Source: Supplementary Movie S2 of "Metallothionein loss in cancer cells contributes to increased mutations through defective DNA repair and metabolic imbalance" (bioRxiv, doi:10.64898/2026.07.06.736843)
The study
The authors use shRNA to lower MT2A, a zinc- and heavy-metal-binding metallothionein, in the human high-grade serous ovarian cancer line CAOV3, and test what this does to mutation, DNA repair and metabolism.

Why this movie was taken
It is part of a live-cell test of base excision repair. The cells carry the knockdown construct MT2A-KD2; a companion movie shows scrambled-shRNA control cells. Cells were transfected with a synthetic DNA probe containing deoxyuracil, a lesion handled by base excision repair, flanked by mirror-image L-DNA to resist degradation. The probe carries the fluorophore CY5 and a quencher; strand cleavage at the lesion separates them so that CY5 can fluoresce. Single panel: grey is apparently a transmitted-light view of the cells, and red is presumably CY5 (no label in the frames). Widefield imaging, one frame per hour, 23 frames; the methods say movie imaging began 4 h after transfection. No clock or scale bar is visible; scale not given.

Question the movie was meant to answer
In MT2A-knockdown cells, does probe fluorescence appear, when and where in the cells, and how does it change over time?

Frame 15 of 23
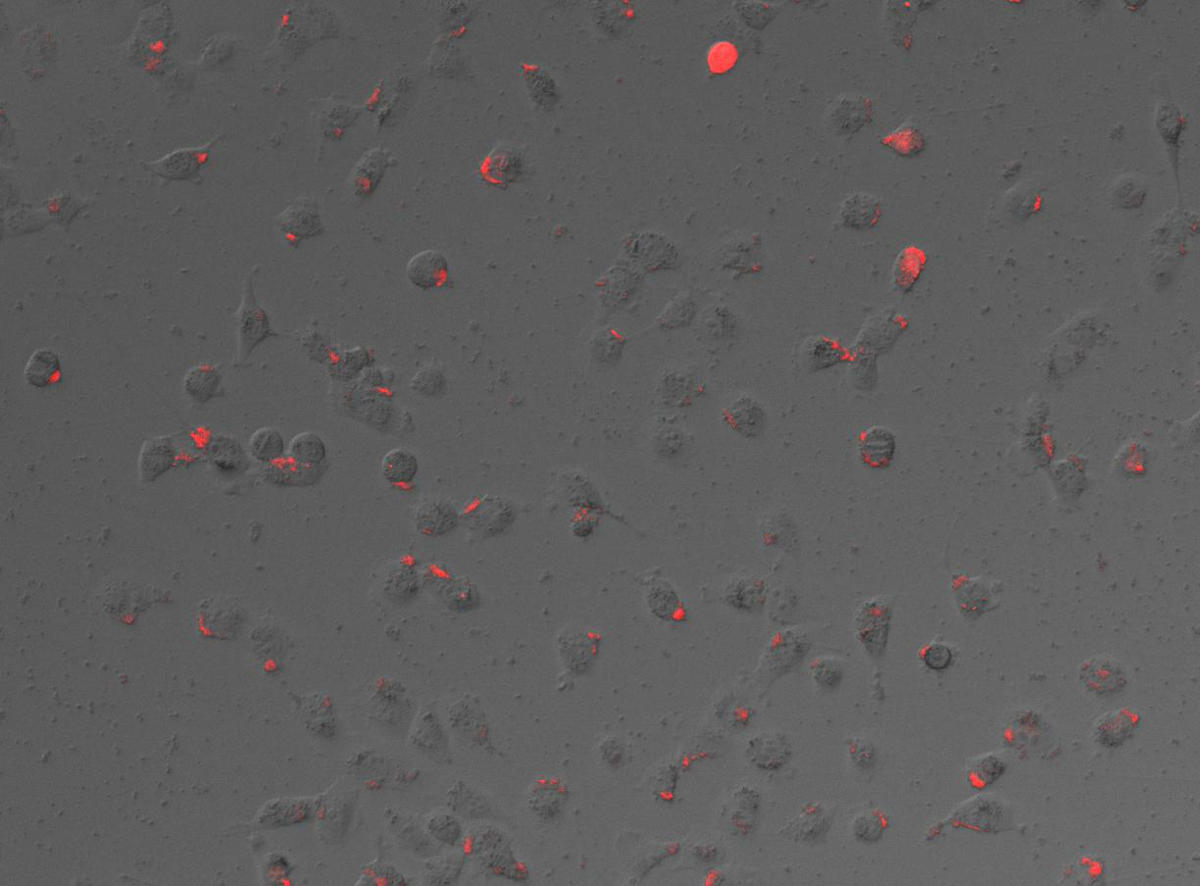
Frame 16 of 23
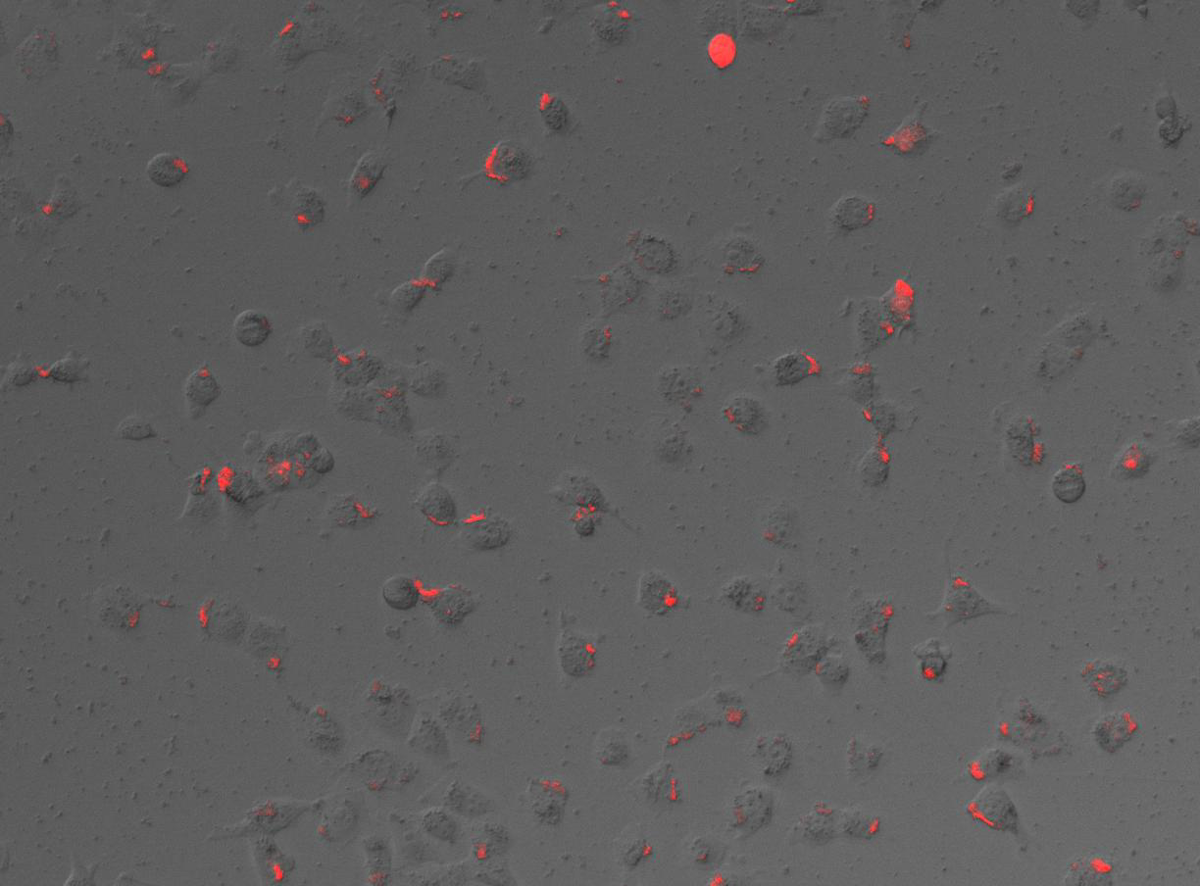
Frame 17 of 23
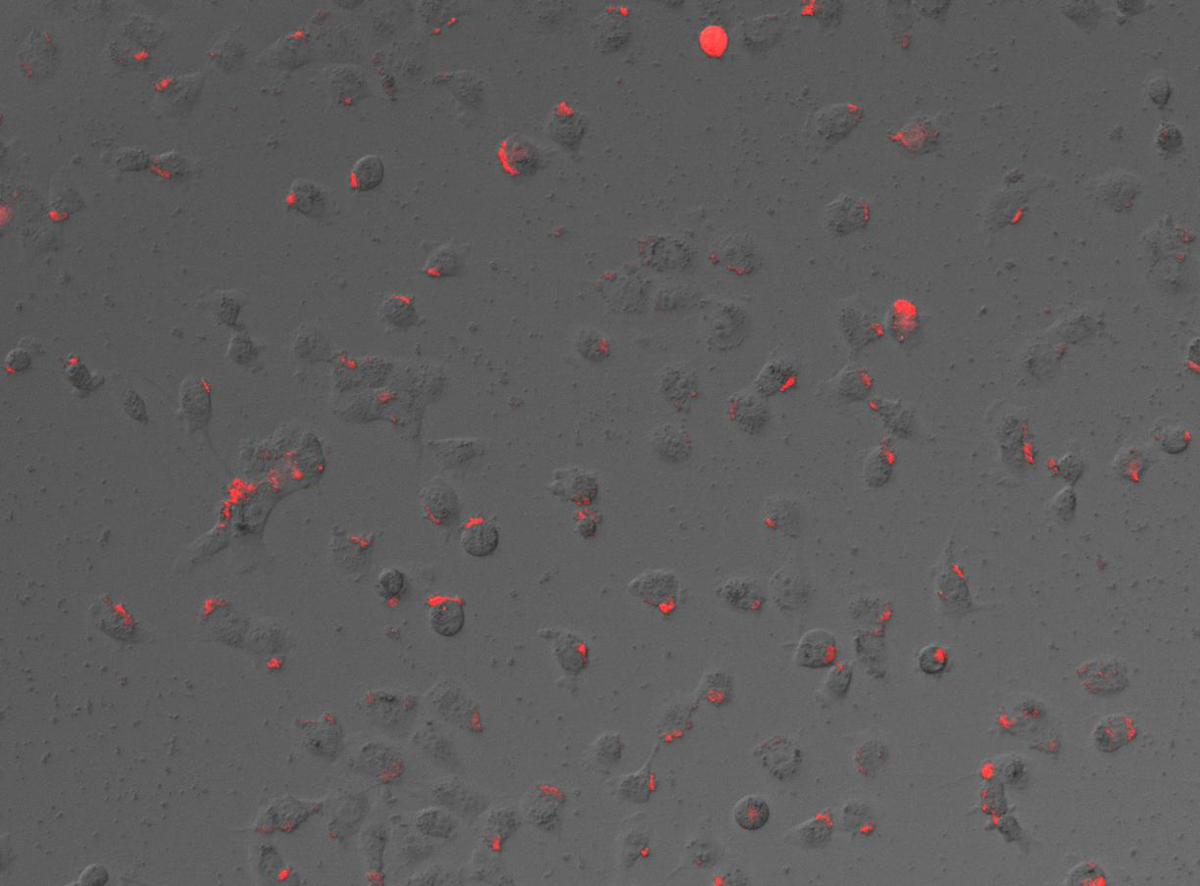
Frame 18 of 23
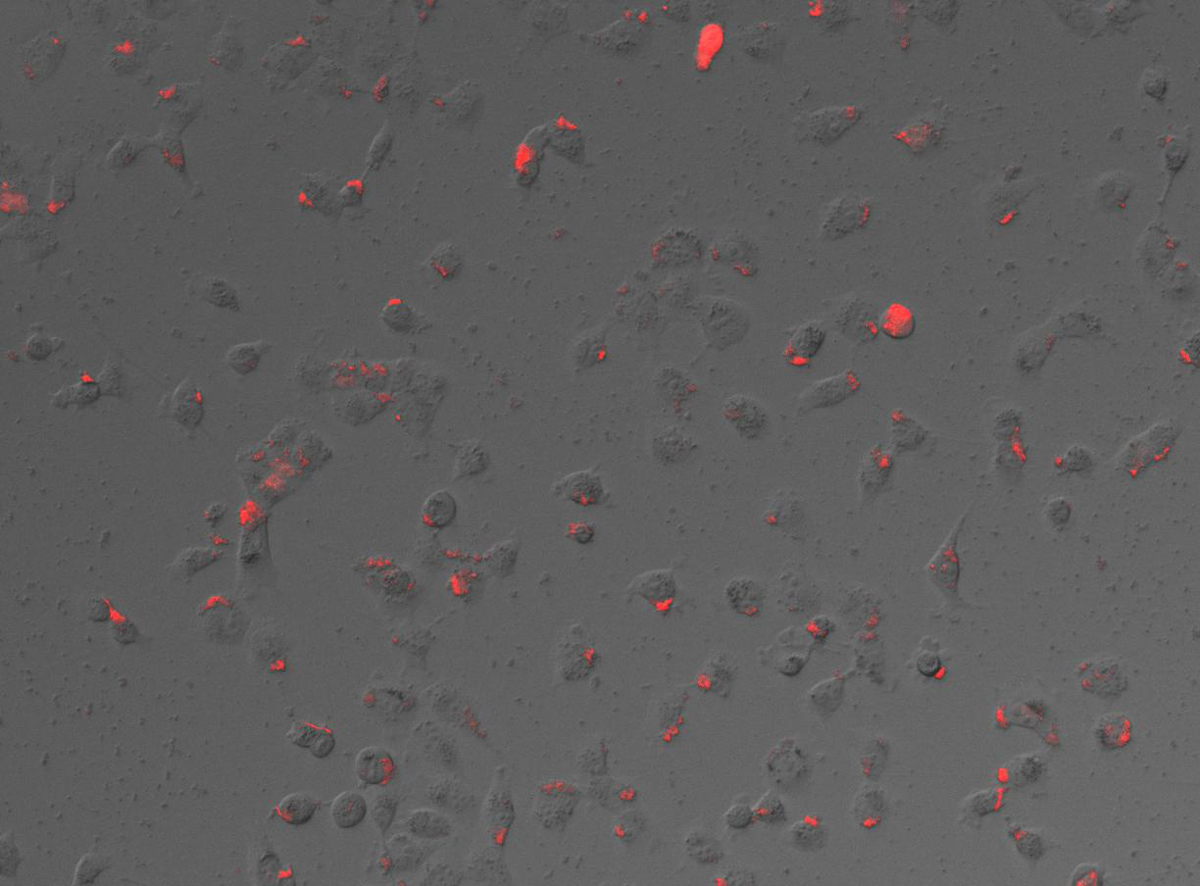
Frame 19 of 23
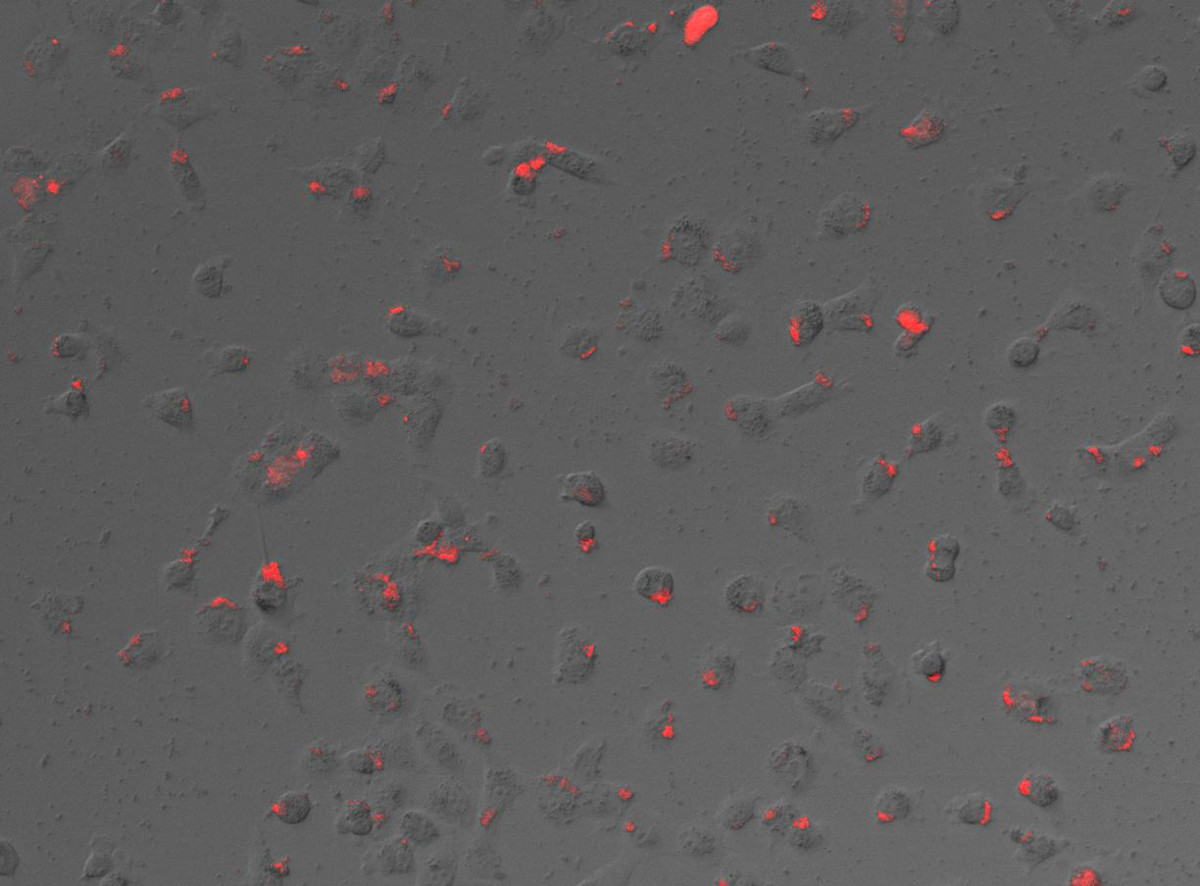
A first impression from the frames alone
Late interior CY5 may follow mitotic rounding by a few hours. Seen: two round bodies sit above a CY5 clump in the lower island at frame 15. Puncta and haze then spread over its cells in frames 16-20, and two neighbours hold compact, rounded interior signal in frames 21-23. Where the saturated patch later forms, a round body lies beside a clump in frames 16-17, spread clump-bearing cells follow in frames 18-19, and the patch appears at frame 20. Known: nuclear envelope breakdown helps lipoplex-delivered plasmids reach nuclei. Inference: division may admit probe, or scatter clumps inward, so interior signal could depend on the cell cycle as well as on repair. Many capped cells divide without filling, and the first fills at frame 6 had no clear mitosis, so division is at most a contributor. Identities across hourly frames are uncertain. If true, any difference in proliferation between knockdown and control would confound the assay.

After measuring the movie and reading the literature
Probe can light nuclei without prior cell division
Of 15 cells whose history could be read across the knockdown and control movies, 11 gained interior repair-probe signal with no visible cell rounding in the hours before and 4 gained it after rounding, about the share seen in cells that did not fill, so division is not needed, although a small effect could have been missed.

The reader proposed that interior CY5 follows division. No decisive test can be run on these files: there is one frame per hour and no nuclear or endosomal marker. What can be done is to count.

The described frames are real. In the lower-left island, two round bodies stand over a clump at frame 15, haze follows, and two compact fills appear at frame 21. Near (400, 590), round bodies at frames 16-17 precede spread cells and then a nucleus-shaped fill at frame 20. The second is a plausible post-mitotic fill. The first cannot be assigned, because round and flat cells are stacked.

I traced the large fills in both movies back up to six hours. Of 15 readable cells, 4 had rounded or apparently divided and 11 had not. Five are firm: main D and control b, c, p and o-lower, spread cells with few puncta that filled in one frame. Four of these were measured, for instance b from 2.3k to 56k and D from 8k to 126k. As a matched control I drew random CY5-bearing cells and traced them in the same way; 2 of 10 readable unfilled cells had rounded. A 24 h cycle predicts about 27%. So no excess is seen, though a twofold effect would be missed.

Several results speak against a simple alternative. J rose over five frames, and E, I and the island also filled gradually, so not every fill is one abrupt event. Both well-tracked mitotic families, F and i, filled at the same three-to-four-hour lag. In control b, signal rose from 80k to 136k at division itself. Among 20 hand-picked round cells, only F and i filled clearly, with one hazy case.

The likeliest mechanism is endosomal release followed by nuclear entry, but that is inferred. The paper says as much in words and marks both signals in Fig. 3B. The nearest paper opened, PMC7933600, shows vesicle release and nuclear transport of another oligonucleotide within minutes. Mitosis dependence is established for plasmids (PMC8776997), a larger cargo.

The proposed confound is weak for KD2, which grows like control or slightly faster (Fig. S2B). It is not excluded for KD1, which grows more slowly and has no movie. One lead remains: control b's daughters faded after division, in one cell, while undivided A and e faded too. The result is a small negative: division is not needed for this probe to light a nucleus.

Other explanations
1. Mitosis is the main route to the nucleus. For: F, A, i, l (4 of 15), possibly G/H; established for plasmids (PMC8776997). Against: 11 of 15 fill with no visible rounding; most followed round cells (17 of 20, hand-picked) show no fill in 5-6 h. About 4%.
2. Mitosis contributes modestly, by admitting probe or scattering and rupturing clumps. For: equal 3-4 h lag in F and i; clumps split between daughters. Against: 4/15 v 2/10, no excess. Not testable at this sample size. About 15%.
3. Rounding or stress leads to leakage in sick cells. For: A and D are compact when filled. Against: control b keeps a flat filled nucleus about 5 h, then divides into two spread daughters. About 5% as the general cause.
4. Display, focus or overlapping cells. For: red has a floor and clips; S1 texture changes; the G/H haze lies over stacked cells. Against: 15-100x steps in single cells with neighbours unchanged. About 2% for the firmest fills, about 20% for part of the G/H haze.

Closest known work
Nearest: PMC7933600 (opened), heteroduplex oligonucleotide imaged every 30 s, vesicle release then nuclear transport within minutes. Same: vesicle to uniform nuclear signal. Differs: other oligo, no repair probe, no division analysis in the passages read. What is left as new: only a small tally (4/15 v 2/10) that this BER probe fills nuclei without prior division in CAOV3.
- PMC12379181 (opened): inventors' D/L-DNA probe; unquenched version rapidly nuclear in HeLa. No division tracking in the passages read.
- PMC4482072 (opened): siRNA lipoplex burst release, occasional nuclear influx.
- PMC8776997 (opened): plasmid expression only after mitosis (n=594, median 150 min). The basis of the reader's idea; differs in cargo size and readout.
- PMC9968291 and PMC6344898 (not opened, abstracts only): single siRNA release events; LNA oligos move from cytosol to nucleus within minutes.

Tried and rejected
- Automated cell counts: debris counted as cells; age expectation taken from Fig. S2B instead.
- Hough detection of round cells: many interphase false hits, used only to pick candidates by eye; the forward set also deliberately included known cases F and i.
- Matched-control tracking by nearest clump: five of 16 tracks unreadable; if m7, o4 and o6 were scored as rounded, the control would be 5/13.
- G/H as clean evidence: stacked cells, unresolved identities.
- KD2 v control fill rates: not compared, one field each and unknown display scaling.
- Fade after division: n=1, lead only.
- "One abrupt release explains every fill": dropped, J, E, I and G/H are gradual.

